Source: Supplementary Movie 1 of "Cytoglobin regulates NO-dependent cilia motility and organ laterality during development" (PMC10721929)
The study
The authors make zebrafish mutants of cygb2, which encodes the heme protein cytoglobin 2, and ask whether the gene has a role in development, including the left-right placement of organs. Heart position is one of their readouts, scored in live embryos as left, straight/midline or right.

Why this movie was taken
It is the wild-type reference for heart position and beating; a companion movie shows a cygb2 mutant. A live embryo at 2 days post fertilization is seen in ventral view, in a single colour bright-field panel. There is no fluorescent marker or stain, so contrast comes from the tissue itself. By the methods, live embryos were anaesthetised in tricaine, mounted in agarose and kept free of pigment with PTU. The stated rate is 60 frames/s; the file has 38 frames and no printed clock. The bar reads 20 pixel, with no micrometre calibration. The paper does not say whether the image was mirrored, so image side should not be assumed to equal embryo side.

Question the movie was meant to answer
Where does the heart lie relative to the midline in a wild-type embryo, and how does it move as it beats?

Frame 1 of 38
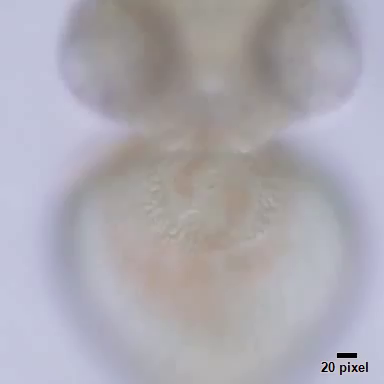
A 2-day-old zebrafish heart sits between the head and the yolk, beneath the two eyes in this ventral view. It is a looped tube with two chambers: venous blood collects over the yolk, enters the atrium, passes through the atrioventricular canal to the ventricle and leaves by the outflow tract toward the head. In other wild-type studies, motile cilia in Kupffer's vesicle drive a fluid flow that biases Nodal signalling to the left; the heart tube then jogs left and loops, normally leaving the atrium on the left and the ventricle on the right by 48 hours (PMC7914448). The experiment asks whether cygb2 is needed for such placement, with this embryo as the normal reference.

The heart already holds blood, whose haemoglobin provides natural contrast. Two separate pools flank the midline. The broader one reaches toward the blood spread over the yolk, so it is probably the atrium; the narrower one, nearer the head and outflow region, is probably the ventricle. This side-by-side arrangement fits a looped heart, but unknown mirroring prevents naming the embryo's sides from the image alone. The ridged rim around them probably marks the pericardial boundary. The presumptive atrium's pool is broader but paler than the ventricle's, so the atrium may be only partly filled, and one still frame cannot establish the phase or direction of flow.

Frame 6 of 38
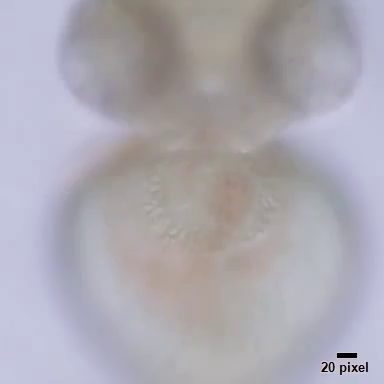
The ventricle is emptying while the atrium fills, so the two chambers are out of phase, as expected of sequential pumping. The narrow blood pool in the presumptive ventricle shrinks to a faint trace between frames 3 and 5, with blood lasting longest toward the outflow, while the presumptive atrium's pool becomes broader and denser and stays continuous with the inflow side at the yolk. That pairing strengthens the earlier chamber identities. Frames 1 to 3 barely differ and the atrium then fills abruptly, so the recording probably holds an image there and the start of ejection is not resolved. Even the five-frame span, 0.08 s at the stated rate, is short for a heart that beats about 1.7 to 2.9 times a second at this age (PMC2773122, PMC8558220).

Ventricular cardiomyocytes are probably contracting after a calcium rise and driving blood into the outflow tract, as the relaxed atrium receives venous return. In other zebrafish work the canal has no working valve yet at 48 hours, and blood runs backward through it for up to about a third of the cycle (PMC2773122). Some backflow into the atrium is therefore to be expected here, although the frames do not resolve it. The chambers keep their places on either side of the midline; only their blood content changes clearly.

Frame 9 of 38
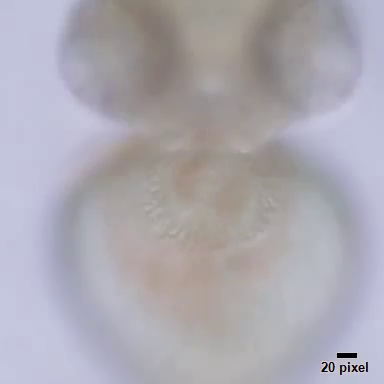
The atrium is now contracting and filling the ventricle, the reverse of the previous phase. The inflow end empties first: the tail of blood linking the atrium to the yolk fades while the main pool is still dense and rounds up. The atrial blood then shifts toward the ventricle, whose pool reappears as a narrow column, and finally the atrium shrinks and pales as the ventricular pool broadens. This takes three frames, 0.05 s at the stated rate, which again is probably too short for a heart of this age.

The order fits a contraction wave running from the venous end toward the atrioventricular canal. In other zebrafish work, pacemaker cells form a ring at the venous pole by 48 hours (PMC7914448) and calcium spreads from one atrial cardiomyocyte to the next through gap junctions, while slow conduction in the canal, present from 36 hours, delays the ventricle (PMC8558220). Here that delay would leave the ventricle relaxed to receive blood. Passage through the canal is not resolved, but the paired loss and gain strongly support the chamber identities. Both chambers stay on their own sides of the midline.

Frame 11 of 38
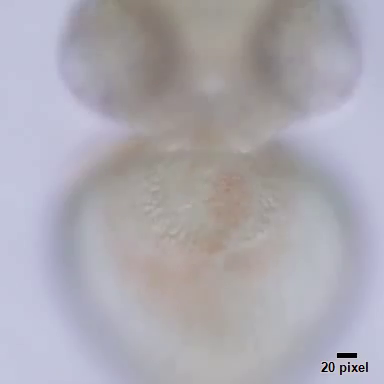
The ventricle ejects again while the atrium refills. The ventricular pool first narrows to a band curving toward the midline and the outflow end, then almost disappears. Over the same two frames the atrial pool lengthens and becomes denser, and its link to the blood over the yolk returns. Blood remaining longest toward the outflow favours forward ejection, and the restored inflow link suggests that venous return supplies much of the atrial gain, though some backflow through the canal remains possible. Relaxing atrial muscle probably lets blood in, perhaps helped by the pull of the contracting ventricle.

The narrow ventricular band of frame 10 was last seen at frame 3, seven frames earlier, whereas frame 11 resembles frame 6, only five frames earlier. The large change from frame 10 to frame 11 probably skips stages, so seven frames is the better estimate of a beat. At 60 frames/s that would still be more than 8 beats per second, against about 1.7 to 2.9 in other 2-day embryos (PMC2773122, PMC8558220), so the file probably does not keep the stated frame rate. The chambers still lie on opposite sides of the midline.

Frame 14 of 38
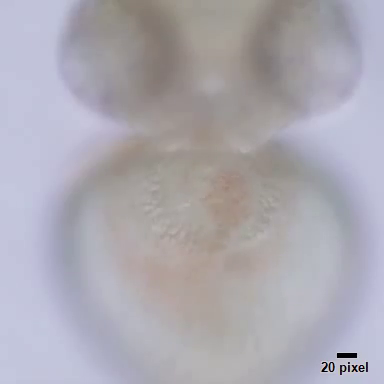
The full atrium is starting its next contraction at the venous end, while the ventricle remains nearly free of visible blood. In frame 14 the inflow tail pales while the main pool stays dense and widens slightly toward the midline. The same order opened the previous atrial contraction, which supports a repeated wave starting at the venous end, probably triggered by the ring of pacemaker cells described there in other 48-hour hearts (PMC7914448).

The atrial pool and its link to the yolk blood barely change from frames 11 to 13. Because this follows an unusually large jump into frame 11, the recording probably held one image, and a real pause of the heart cannot be inferred. The ventricle has not visibly refilled by the time the atrium begins to contract, so it is either still contracted or fills little without the atrial push; the blood alone cannot separate these.

Frame 14 falls between the stages of frames 6 and 7, so a full beat takes seven to eight frames, still implausibly fast at 60 frames/s. Both chambers keep their positions.

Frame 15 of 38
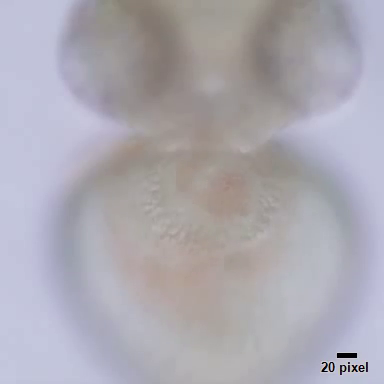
The atrium's contraction has moved on from its inflow end, and the ventricle is just beginning to fill. The tail of blood that was paling in frame 14 is now gone, cutting the atrial pool off from the blood over the yolk. The remaining pool is shorter and rounder, but still dense toward the head. Blood has therefore left the venous end first, as a travelling contraction would produce. Squeezing that end shut would also limit backflow toward the yolk, since the embryonic inflow probably lacks a mature valve.

A faint patch of blood appears in the ventricle near its head end, across the midline from the atrium. The atrial pool now bulges across the midline toward the ventricle, and blood in the gap between the two chambers becomes denser. This favours delivery through the atrioventricular canal into relaxed ventricular muscle, although compression blurs the link and the patch, and some return from the outflow tract could contribute. The matching stage last came between frames 7 and 8, which supports a beat of seven to eight frames.

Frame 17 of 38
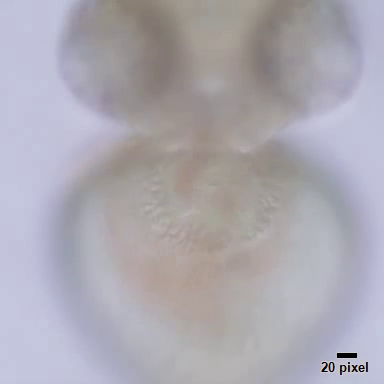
The atrium finishes emptying into the ventricle, and the ventricle then appears to begin ejecting. In frame 16 the atrial pool shrinks and pales as the ventricular patch becomes dense, the same paired exchange seen in the previous beat, and a band of blood crosses the midline between them, probably in the atrioventricular canal. By frame 17 that band has faded, only a faint atrial trace is left, and the ventricular blood has narrowed into a band slanting toward the midline and the outflow end. Ventricular muscle is probably beginning to contract as the delayed electrical wave arrives from the canal.

The atrium has not regained blood while the ventricular band narrows, which favours forward ejection and argues against substantial backflow at this stage, though flow through the outflow tract is not resolved. Blood also darkens at the yolk-side inflow before the atrial pool grows, so venous return probably starts the next filling as atrial muscle relaxes.

These stages resemble frames 8 and 9, supporting a repeat of seven to eight frames. The chambers remain on opposite sides of the midline.

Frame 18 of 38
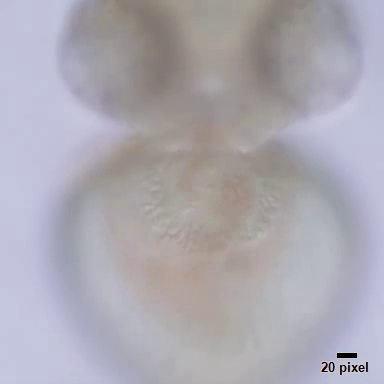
The atrium refills rapidly while the ventricle continues to eject, so venous return and ventricular systole overlap. Within one frame the atrium goes from a faint trace to a broad, dense pool reaching headward, and its trail to the blood over the yolk is restored. Blood had already gathered at this inflow end in frame 17, which supports filling from the venous side as atrial muscle relaxes.

The ventricular band meanwhile becomes thinner and paler but persists toward the outflow end, and blood at the midline just headward of it looks slightly denser. This fits contraction pushing blood into the outflow tract, though compression makes that small gain uncertain. The atrium gains far more blood than the ventricle visibly loses, so backflow through the canal could supply only a small part of it.

The stage falls between frames 10 and 11 of the previous beat, again about seven frames earlier, so the rhythm looks regular.

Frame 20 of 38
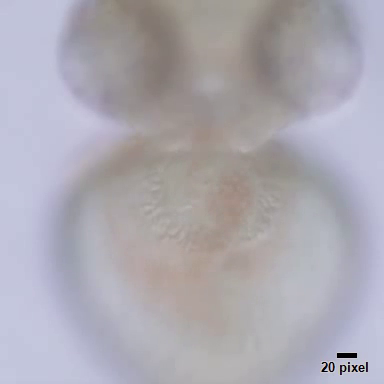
The ventricle finishes ejecting while the atrium tops up, bringing the heart to the full-atrium, nearly empty-ventricle state that precedes the next atrial beat. Ventricular blood thins to a narrow streak in frame 19 and is only a faint trace near the outflow end by frame 20. Its loss from the far end first favours forward ejection, with the muscle probably squeezing the lumen almost shut. In other embryos of this age, the ventricular wall is only one or two cardiomyocytes thick, so a simple tube can empty this way without the trabecular network that forms later.

Atrial filling has slowed after the jump at frame 18: the pool becomes denser and widens toward the midline while remaining joined to the yolk blood. Relaxed atrial muscle is probably stretching as venous return continues, although slight backflow through the canal could add to it. The chambers still flank the midline.

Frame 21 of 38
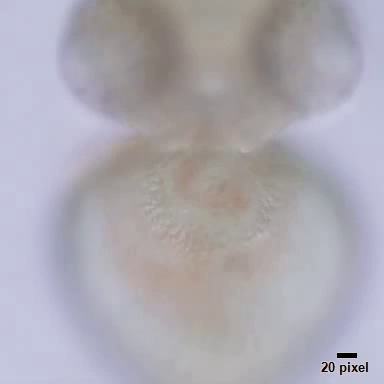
The atrium is contracting and blood is passing into the relaxed ventricle. In one frame, its inflow tail disappears and the remaining pool becomes shorter and paler, while a distinct column of blood appears in the nearly empty ventricle. A faint band extends from the atrial pool across the midline toward the yolk-facing end of that column. As in frame 16, it probably marks the atrioventricular canal, and its return at the same stage strengthens the evidence for blood moving between the chambers, although compression blurs its edges. The continuity and paired exchange make return from the outflow tract a less likely main source.

Cardiomyocytes at the venous end have probably contracted first, closing off that end as pressure opens the canal cushions; this step is inferred from earlier beats, because the stages seen in frames 14 and 15 are missing between frames 20 and 21. This is the largest single-frame change so far, and frame 21 matches frame 16, only five frames earlier. Skipped stages explain that better than a sudden faster beat. The chambers keep their places, joined across the midline by the loop.

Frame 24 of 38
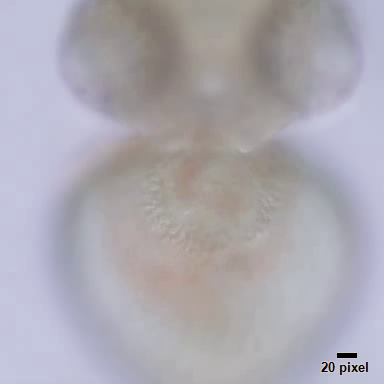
The atrium finishes emptying into the ventricle, and the ventricle is probably starting to eject. From frames 21 to 23, both blood pools and the band between them barely change. A heart is unlikely to stall halfway through an atrial contraction, so the video probably holds one image here, as it appears to at frames 11 to 13. Each hold follows a large jump, so the skipped time seems to be given back and the count of frames per beat survives.

By frame 24 the atrium keeps only a pale trace and the canal band has faded, while ventricular blood forms a longer column leaning toward the midline and outflow end. Blood over the yolk becomes denser near the inflow, consistent with venous return gathering while the atrium is still nearly empty. The same stage appeared near frames 9 and 17, so it recurs every seven to eight frames, but without a trustworthy frame rate this cannot give a heart rate. The chambers still flank the midline.

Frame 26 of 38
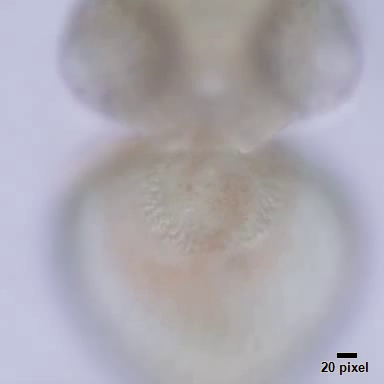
The ventricle completes its ejection while the atrium refills from the venous side. In frame 25 the ventricular column narrows and pales but still points toward the outflow end. The atrium is still pale, with only a faint strand of blood appearing along its path from the inflow. Because the ventricle loses blood before the main atrial pool gains any, this beat argues more strongly for forward ejection over backflow through the canal, although flow in the outflow tract remains unresolved.

By frame 26 the ventricle holds only traces, while dense blood runs continuously from the inflow through the length of the atrium. Relaxed atrial muscle is probably admitting blood already gathered over the yolk, perhaps helped by suction from the contracting ventricle. The refilled atrium also shows the heart's layout clearly: blood enters close to the midline at the yolk-side rim, then curves out to the atrium's side, opposite the ventricle. This placement has recurred with each beat.

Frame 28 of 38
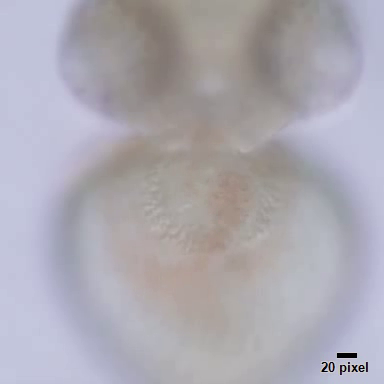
The atrium reaches its fullest state while the last blood clears from the ventricle, leaving the heart ready for another atrial contraction. The atrial pool becomes denser and spreads toward the midline, mostly by frame 27, with little further gain by frame 28. Filling therefore slows as the relaxed, thin atrial wall stretches and its pressure probably approaches that of the returning venous blood. The inflow tail remains joined to the blood over the yolk, so the contraction wave has not visibly started from that end.

The specks of blood left in the ventricle fade to a strand at its midline edge by frame 27 and to a trace by frame 28. Blood at the outflow-facing edge thins last, after the far end has already emptied, and the ventricle does not regain any. This fits forward emptying toward the head. The patch of blood at the midline just headward of the ventricle does not clearly change, so passage along the outflow tract itself is not resolved. The atrium and the emptied ventricle keep their places on opposite sides of the midline.

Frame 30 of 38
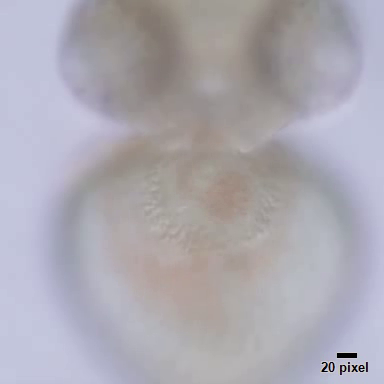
The atrium has begun its next contraction at the venous end, and blood is starting to enter the ventricle. In frame 29 the inflow tail pales while the main atrial pool stays dense. By frame 30 the tail is gone, and the pool is rounder and bulges toward the midline, where the canal lies. The venous end is probably squeezed nearly shut, so pressure pushes the remaining blood toward the ventricle.

A faint ventricular patch appears near the head end, with a weak band running from it to the atrial pool. That link favours filling through the canal over return from the outflow tract, though compression blurs such pale signals.

Frames 29 and 30 closely match frames 14 and 15, so two beats span about 15 frames, or 7.5 frames each. The same stage of the beat between them would fall near frames 21 to 22, where the held image hides it. The rhythm therefore looks regular. The chambers still flank the midline.

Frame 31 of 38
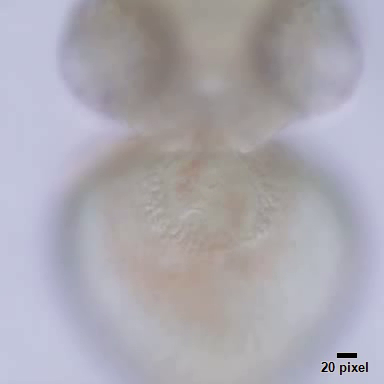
The atrium has finished emptying into the ventricle, and the ventricle is probably already ejecting. In one frame, the rounded atrial pool collapses to a pale strand along the atrium's outer side, while the weak ventricular patch becomes a dense, narrow column slanting toward the midline and outflow end. The band across the canal region has also gone. The ventricle's fullest, relaxed state probably fell between these frames, so the delay between atrial and ventricular contraction cannot be measured here.

The column is densest at its outflow end, where it reaches the rim close to the midline, which fits blood being squeezed toward the outflow tract. The midline patch headward of it gains no blood, so passage onward is not resolved. Blood also gathers at the inflow by the yolk rim, so the pale atrial strand could be leftover blood or the first refill. The stage is closest to frame 25, six frames earlier, and follows frame 17's; another large jump between frames explains this better than a shorter beat. The chambers still flank the midline.

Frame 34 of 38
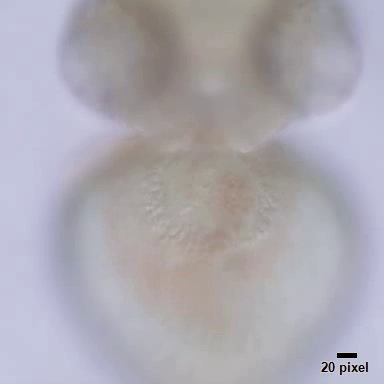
The ventricle has ejected nearly all its blood while the atrium has refilled from the yolk side. Frames 31 to 33 are essentially identical, then by frame 34 only traces remain in the ventricle, and the pale atrial strand has become a broad pool continuous with dense blood at the inflow. The atrial pool is speckled, perhaps because individual red cells are entering relaxed muscle. The midline patch just headward of the ventricle changes too little to show where the ejected blood went. Since the intermediate steps are also missing, this interval alone cannot exclude some backflow into the atrium, which is common through the canal at this age (PMC2773122).

Near-identical frames recur at 11 to 13, 21 to 23 and 31 to 33, ten frames apart and each in a different cardiac phase, so they are recording holds, not physiology. Frame 34 falls close to the stages of frames 19 and 27, keeping the repeat at 7.5 frames, with the chambers still flanking the midline.

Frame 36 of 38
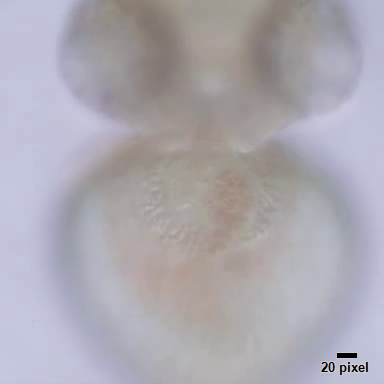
The atrium completes its filling while the ventricle stays nearly empty, so the heart is again ready for an atrial contraction. By frame 35 the blood densest at the yolk rim has spread along the inflow tail, and the main atrial pool has become denser and wider toward the midline. Frame 36 adds only a little more widening. The ventricle holds only traces throughout, too little blood to account for the atrium's gain, so venous return is the likely main source at this stage. Relaxed atrial muscle is probably stretching until its pressure nears that of the returning blood.

The ventricle does not visibly refill during this wait, either because its muscle is still contracted or because little blood enters it without the atrial push. Flow beyond it in the outflow tract is not resolved. The inflow tail is still joined to the yolk blood, so the next contraction has not visibly begun. This repeats the stage at frames 27 to 28, with the chambers still flanking the midline.

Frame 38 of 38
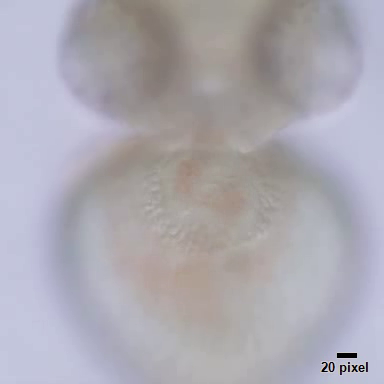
The atrium starts another contraction at its venous end and pushes blood into the relaxed ventricle. In frame 37 the inflow tail shortens and fades while the main atrial pool rounds up and stays dense, so the blood is displaced forward before much leaves the chamber. By frame 38 the tail is gone, the atrial pool is smaller and paler, and the ventricle holds a dense column. A faint band across the midline joins them, as at frames 16 and 21, which again supports filling through the atrioventricular canal. Atrial cardiomyocytes have probably fired in sequence from the inflow, with slow canal conduction keeping the ventricle relaxed.

This stage was seen at frames 8, 16, 21 to 23 and now 38, with one unsampled occurrence expected in the jump between frames 30 and 31. Four beats therefore span 30 frames, 7.5 frames each, with no visible change of rhythm. Throughout the movie the two chambers keep their places flanking the midline and fill and empty alternately. Unknown mirroring still leaves the embryo's left and right unassigned from the image alone.

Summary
Blood collecting over the yolk enters the atrium, crosses the atrioventricular canal, fills the ventricle and leaves toward the outflow tract and head. The embryo repeated this sequence about five times. Atrial contraction, seen as loss of the inflow tail followed by ventricular filling, appears at about frames 7–9, 14–17, 21–24, 29–31 and 37–38. Between these, the ventricle empties, its far end before its outflow end, and the atrium refills (frames 3–5, 9–11, 17–20, 24–28 and 31–35). Pacemaker cells at the venous end probably start each beat, and slow canal conduction probably delays the ventricle, but the movie shows blood content, not electrical activity. Flow inside the outflow tract is not resolved: the midline blood headward of the ventricle does not change with the beat.

The beat is regular at about 7.5 frames. Images are held every tenth frame (1–3, 11–13, 21–23, 31–33), but each hold matches the stage expected near its end, so the frame count is preserved. At 60 frames/s this would be eight beats per second, against about 1.7 to 2.9 in other 48-hour embryos (PMC2773122, PMC8558220). The file therefore probably runs nearer 13–22 frames/s, and its 38 frames probably cover about 2–3 s instead of 0.63 s. The companion mutant movie shows holds at the same frames and a similar beat in frames, so these features belong to the recording.

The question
The movie answers partly. Its strongest answer is that the looped heart spans the midline, with atrium and ventricle on opposite sides, and keeps this layout through every beat. Frame 14 shows the full atrium with an almost bloodless ventricle. Frames 16, 21 and 38 show both chambers holding blood, joined by a band across the midline. The motion is clear: the chambers fill and empty alternately, with the atrium emptying from its venous end.

The image alone does not prove left and right, but the authors caption this embryo as left-looped and the companion cygb2 mutant as right-looped. In the same ventral orientation, the mutant's atrium and ventricle lie on the opposite sides from here. If the view is unmirrored, this wild-type atrium lies on the embryo's left, the usual arrangement (PMC7914448), which agrees with the caption. One embryo of each kind cannot show how consistent the placement is, or how cygb2 affects it.

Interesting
The ventricle may depend strongly on atrial contraction for filling. In four beats it stays nearly free of visible blood until the inflow tail has begun to close (frames 6–8, 13–15, 28–30 and 36–38). I am confident of the order, less so of the cause, because the ventricle might simply still be contracted. High-speed imaging of labelled red cells and myocardium, with and without atrial silencing, would test this.

The venous end may act as a valve. It empties before the main atrial pool (frames 7, 14–15, 29–30 and 37), so a contraction wave could limit backflow to the yolk. The order is well supported; the valve role is a guess here, although flow modelling of the younger heart tube found that the wave from the inflow prevents such reversal (PMC3751826). Calcium imaging with red-cell tracking at the inflow would test both.

Blood over the yolk is asymmetric, with the broader field mainly toward the ventricle's side (frames 1, 14, 30 and 38). In the mutant with the opposite heart layout it is nearly even, not reversed, so it does not simply follow heart side. Unequal venous channels, tilt or mounting could explain it, and my confidence is low. Endothelial and red-cell reporters in level-mounted siblings, scored alongside heart side, would test it.

